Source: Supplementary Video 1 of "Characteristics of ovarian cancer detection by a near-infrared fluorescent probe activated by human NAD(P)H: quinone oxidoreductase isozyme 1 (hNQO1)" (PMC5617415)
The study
The authors test Q3STCy, a probe designed to be quenched until the enzyme hNQO1 removes its quinone group, for detecting peritoneal ovarian cancer metastases in mice. They compare it with gGlu-HMRG, a green probe activated by another enzyme, GGT.

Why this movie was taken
It belongs to the ex vivo spraying experiments, whose image series were used to calculate kinetic parameters of the signal. Left: a tumour extracted from a nude mouse, grown under the skin from human SHIN3 ovarian cancer cells. Right: extracted mouse small intestine, marked by a fixed white asterisk. The methods give 10 µl of 100 µM Q3STCy, with images before spraying and every 1 min up to 60 min after (61 frames). Light blue is the spectrally unmixed probe signal (emission scanned 700-900 nm; Maestro imager). No clock or scale bar is visible. The file was matched to this video by its colour and file order; it carries no probe label.

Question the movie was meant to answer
How does probe fluorescence in tumour and in small intestine behave over time after spraying, and do the two tissues differ?

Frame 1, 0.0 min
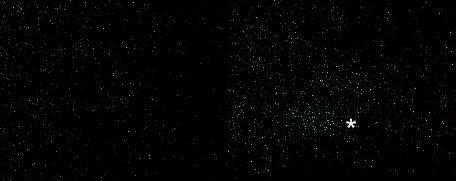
Two excised tissues with different enzyme make-up are about to serve as reaction chambers for Q3STCy: a tumour of human SHIN3 ovarian cancer cells and a piece of normal mouse small intestine. hNQO1 is a mainly cytosolic enzyme that uses NADH or NADPH to reduce quinones by two electrons, a detoxifying step that avoids reactive semiquinones, and many carcinomas overexpress it. In probes of this type, the reduced quinone cyclises and drops off, which frees the quenched dye. Signal should therefore require probe entry, active enzyme and remaining NAD(P)H, since neither tissue has a blood supply to renew its reductant. The intestine is a demanding comparison because its brush border is rich in GGT, the enzyme that activates gGlu-HMRG; the question is whether the hNQO1 probe stays dark there.

At this first time point, which the protocol places before spraying, neither tissue shows convincing probe activation. The tumour cannot be told from background even after brightening. The intestine has a very faint, patchy excess near the asterisk, probably autofluorescence, perhaps from chlorophyll products of chow in the lumen, that unmixing did not fully remove. It is too close to noise to count as enzyme activity, but it sets a baseline for judging later intestinal signal.

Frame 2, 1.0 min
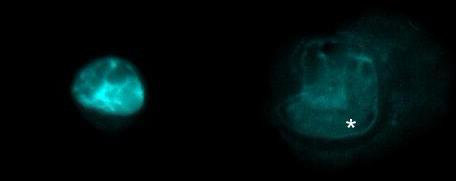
Within the first minute of probe contact, the tumour becomes about twice as bright as the intestine, as expected if SHIN3 cells reduce the quinone faster than gut cells. Unequal dosing or tissue thickness could look the same at one time point. Both tissues now stand well above the pre-spray baseline, so autofluorescence alone cannot explain the intestinal signal. The intact probe is described as essentially non-emissive and SHIN3 cells as enzyme-positive (PMC13648239), so freed dye probably contributes much of the tumour's glow. In a minute a small molecule probably diffuses no more than about 100 µm into tissue, so this turnover most likely belongs to cells near the surface.

The tumour's signal is uneven: a brilliant patch and strands lie beside dimmer areas. Unequal wetting by the 10 µl drop, or differences in viable cell density or enzyme level, could each cause this.

The intestinal loop glows diffusely with slightly brighter edges, and a fainter haze extends beyond it. That haze suggests some signal comes from liquid on the tissue, through residual probe emission or dye already freed, or from scattered light, rather than from gut cells alone. Continued rise would support turnover.

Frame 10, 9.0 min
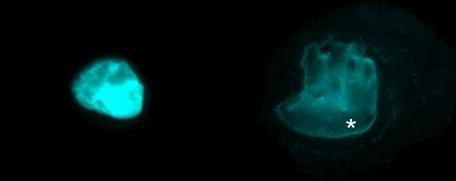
Sustained probe turnover now shows in the tumour. Its first-lit region gains modestly until 4 min while the dimmer parts hold still; then both climb, fastest between about 5 and 7 min, and the first-lit region reaches the display ceiling by 7 to 8 min, so its further gain is hidden. This fits SHIN3 cells taking up Q3STCy and freeing dye faster than it escapes. In the opening minutes the brightest spot also shifts from the strands lit at 1 min into the neighbouring lobe, so liquid or dye is probably still redistributing. The uneven pattern persists; unequal dosing or patches of less viable tissue remain possible.

The intestine first fades by about an eighth, and the haze around it by more, reaching a minimum at 3 to 4 min. That suggests loose probe or dye spreading or soaking in. All parts of the gut then brighten, by about half on average by 9 min, most at the crease and least in the darker folds. The upturn coincides with the tumour's. Probe entry and quinone release could impose this lag in both tissues, but so could a shared condition such as warming. A single gain step is unlikely, because the rise is spread over several minutes and differs in proportion between regions.

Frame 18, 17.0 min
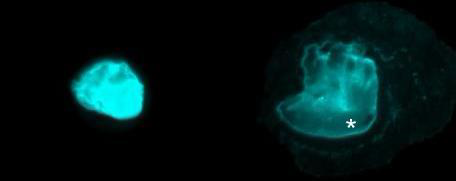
Both tissues are still freeing dye, and the intestine's response now looks like real accumulation. The gut gains about 40% from 9 to 17 min, though its pace has eased since the first upturn. The crease where the folds meet the loop gains most in absolute terms, but the wall beside the asterisk rises by a similar fraction, so activation is widespread rather than confined to the crease. The surrounding wet area stays very dim, so leftover free probe is an unlikely cause. Mouse gut cells probably hold some NQO1 or other quinone-reducing activity, and bacteria at exposed lumen could add to it. The pattern need not map enzyme, though: folds stack more tissue, and creases hold more liquid.

In the tumour, the first-lit region shows no further gain at the display ceiling, while the slower parts brighten by roughly a quarter. These slower regions therefore still turn over probe, which weakens the idea that they are wholly non-viable; thinner dosing or lower enzyme remains plausible. About a third of the tumour is at or near the ceiling, so the narrowing gap between the tissues cannot by itself be taken as lost selectivity.

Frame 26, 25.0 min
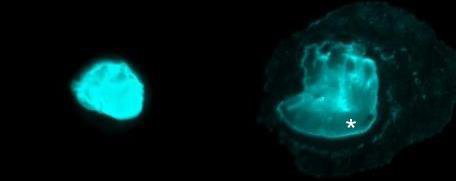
The intestine keeps converting probe, but more slowly: its average gain is now about 70% of the previous interval's rate. Continued rise, if enzymatic, means some gut cells still have NAD(P)H to spend long after losing their blood supply; the slowing may mean that probe or reductant is becoming scarcer. The crease brightens most and comes close to the display ceiling, but the loop wall rises by a similar fraction, near a fifth. A crease could gain more in absolute terms by holding a deeper pool of probe against more cell surface, by trapping freed dye, or by exposing tissue richer in reductase. Evaporation could also concentrate dye there, and the faint rise in the surrounding wet area fits either drying or slight leakage of freed dye.

The tumour now behaves in two ways. Its remaining dim patches fill in further, so slower regions are probably still turning over probe. Inside the region that lit first, a faint dimmer streak opens, although those cells were the brightest at 9 min. Local probe may be running out there while dye sinks deeper, escapes or bleaches; the change is still only a percent or two.

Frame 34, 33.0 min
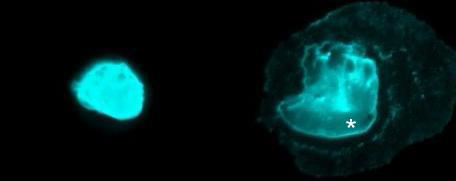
The intestine is still accumulating freed dye, at a pace that continues to ease. The crease reaches the display ceiling and its bright zone widens into the neighbouring folds, while the loop wall beside the asterisk gains about as much in proportion as the gut as a whole, an eighth or so. This fits slow quinone reduction by many gut cells, with dye perhaps also spreading out of the crease. Slowing without a stop could reflect shrinking probe or NAD(P)H, which the movie cannot separate.

The surrounding wet area brightens too, proportionally fastest at its far edge, although it remains very dim. Leakage from the gut alone should favour its near side. Drying, which carries solute to the margin of a drop, or enzyme from shed cells may contribute. Direct reduction by NADH is probably minor, since a related probe with the same quinone trigger reacted with a half-time of 35 h (PMC13648239). Some of the gut's gain may therefore not come from reductase inside its cells.

In the tumour, the last dim patches shrink, consistent with continued turnover in slower regions. The first-lit region keeps dimming slightly and over a broader area, so the two kinds of region are now almost equally bright.

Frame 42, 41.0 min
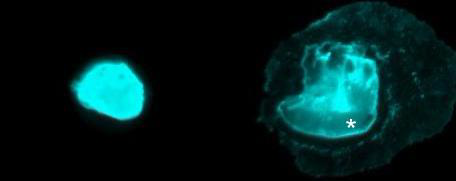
The tumour's pattern has reversed: the parts that lit last now outshine the region that lit first. The late regions still gain a little as their dark spots fill, while the first-lit region keeps fading. Falling signal there beside rising signal elsewhere argues against a change in lamp or gain. Cells that converted probe fastest may have used up their local supply, leaving loss, deeper diffusion or bleaching of dye to show. Dye dense enough to quench itself, or saturated raw images upsetting the unmixing, could also dim the richest area.

The intestine accumulates dye more slowly than before. The near-saturated wedge at the crease broadens, the bright patches further from the loop enlarge, and the loop wall rises by about a tenth. The border between wedge and wall stays sharp, so the wall is probably a separate surface, perhaps shielded by its serosa or holding less probe or reductase. Rounded dark spots within the folds remain comparatively dark, perhaps fat, gaps or poorly wetted tissue. Some of these "folds" could be mesentery, in which case their signal would not report gut epithelium.

The far edge of the surround brightens by over a third, so drying or activation outside the tissue continues.

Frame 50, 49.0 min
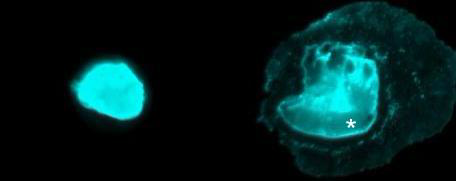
The intestine is nearing a plateau in places but not everywhere, and its average gain is about a sixth of that at the first upturn. The wedge has stopped brightening, next to the display ceiling, and the central folds level off well below it, so their stop is not just clipping: probe, reductase or NAD(P)H may be limiting there. The base of the folds and the loop wall still gain about 5 to 6%, and separate patches further from the loop gain less. Small molecules could diffuse a few hundred micrometres in 8 min, so spreading dye may feed areas beside the wedge; distant patches brightening in place fit local release better. The surround's far edge continues to brighten.

In the tumour, the last dim spots have almost disappeared and the late-lit regions stop gaining, while the first-lit region falls by about 3%. Release there no longer appears to match loss, with self-quenching or distorted unmixing as alternatives.

The relative separation between tissues was largest at about 4 to 6 min, when the tumour showed nearly three times the gut's signal; the absolute gap peaked near 9 to 11 min. By 15 min the gut had already made almost half of its rise so far, so clipping is not the only reason the gap narrowed.

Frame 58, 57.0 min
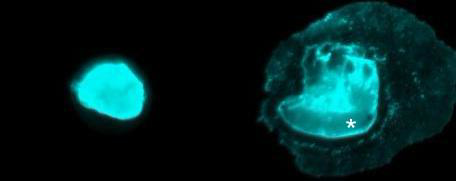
The intestine is still accumulating freed dye slowly on average, so at least some of its tissue probably still has both probe and NAD(P)H. The gain now comes mainly from the base of the folds beside the wedge and from the loop wall, each up by about 6%; the central folds stay level, and the wedge itself dips very slightly. The wall and the rounded dark spots remain comparatively dim, so dye has not evened out across the tissue. The surround brightens most at its far edge, by more than a quarter, so drying or activation outside the tissue is still adding signal.

In the tumour, the first-lit region falls by a further 3% or so, and its dimmest part is where the brilliant patch stood at 1 min. The late-lit regions, whose dark spots have now filled, hold nearly steady. A decline tied to where dye appeared first fits local exhaustion of probe or reductant followed by dye loss or bleaching. It also fits self-quenching, or saturated raw images misleading the unmixing, where dye is densest. The slight dip of the gut's wedge after it neared the ceiling keeps these last explanations open.

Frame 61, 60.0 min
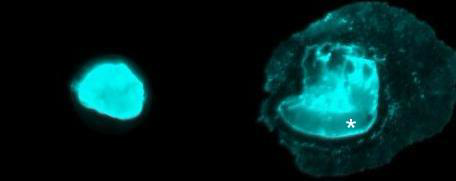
The last three minutes continue the slow trends: the intestine gains about 1%, the same pace as in the previous eight minutes, so a full plateau is still not reached. The crease and folds keep their freed dye, while the rounded dark spots and the wall beside the asterisk remain dimmer, so an hour of diffusion has not evened the tissue out.

The tumour's first-lit region slips by about another 1% and now stands roughly 12% below its level at 11 min. That peak was at the display ceiling, so the true fall may be larger. The decline has been steady rather than a flicker. It fits release no longer keeping pace with dye loss or bleaching, though self-quenching or an unmixing error in the densest area could look the same.

Over the hour, the tissues differ mainly in initial brightness and in how soon they level off: the tumour was bright within a minute and its fastest region reached the ceiling by 7 to 8 min, whereas the intestine needed about 18 min for half of its rise and kept gaining. That fits higher hNQO1 activity in SHIN3 cells, but without an inhibitor or enzyme-deficient control, the movie cannot assign either signal to that enzyme.

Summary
Q3STCy is designed to stay dark until hNQO1, spending NADH or NADPH, reduces its quinone, which then falls away and frees the dye. Excised tissue can continue this only while it has probe, active enzyme and reductant.

At 0 min neither tissue showed convincing activation. By 1 min the tumour of SHIN3 cells was bright and the intestine weakly lit, though dosing and loose liquid may have shaped this first signal. From about 4 min both tissues climbed. The tumour's first-lit region reached the display ceiling by 7 to 8 min, then faded slowly from about 13 min, to roughly 12% below its peak by 60 min. Slower regions filled in until about 41 to 45 min and outshone it from then on, so the tumour's pattern reversed.

The intestine's early glow faded until 3 to 4 min, then all its parts brightened, quickly at first and ever more slowly. Half of its rise was done by about 18 min. Its central folds levelled off after about 41 min, while other parts still gained at 60 min.

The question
The movie answers this partly. The tissues clearly differ: the tumour is over twice as bright at 1 min and partly saturated at 9 min, when the intestine is still dim. The intestine then accumulates signal throughout the hour, as the 17, 33 and 60 min frames show, so it does not stay dark. This agrees with the probe developers' account of a rapid tumour rise and a slower rise in bowel (PMC13648239). Displayed signal is most selective at about 4 to 6 min, nearly three to one, and falls to about 1.3 to one by 60 min.

The display ceiling hides the tumour's true peak, so these ratios are lower limits where it is clipped. The narrowing is still partly real, because the gut rises while much of the tumour stops or fades. Only one piece of each tissue is shown, without an inhibitor, so higher hNQO1 activity in the tumour is a fitting explanation, not a demonstrated one.

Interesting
1. The tumour dims where it lit first. Local loss of probe or reductant followed by dye escape or bleaching, self-quenching of dense dye, or saturated raw images misleading the unmixing could explain this. The reversal is certain, its cause is not. Test with unsaturated exposures, a second spray at 30 min, and an already uncaged dye at several doses.

2. Both tissues turn upward together at about 4 min, after a lag. Probe entry and quinone release, or shared warming, could cause it. In the companion gGlu-HMRG movie the gut's first glow also fades within about 3 min, but the tumour climbs without a pause; this suggests spreading liquid is common to spraying and the lag may belong to Q3STCy or to its uptake. Confidence is moderate. Test with controlled temperature and cell lysates.

3. The area around the intestine gains signal most at its far edge and specks, while a band beside the loop stays dim. Simple leakage should favour that band, so drying, shed cells, mucus or bacteria may contribute. I am fairly sure of the pattern, unsure of its source. Test with probe on a tissue-free surface, washed gut, and humidified samples; dicoumarol or Nqo1-null gut would test the enzyme.

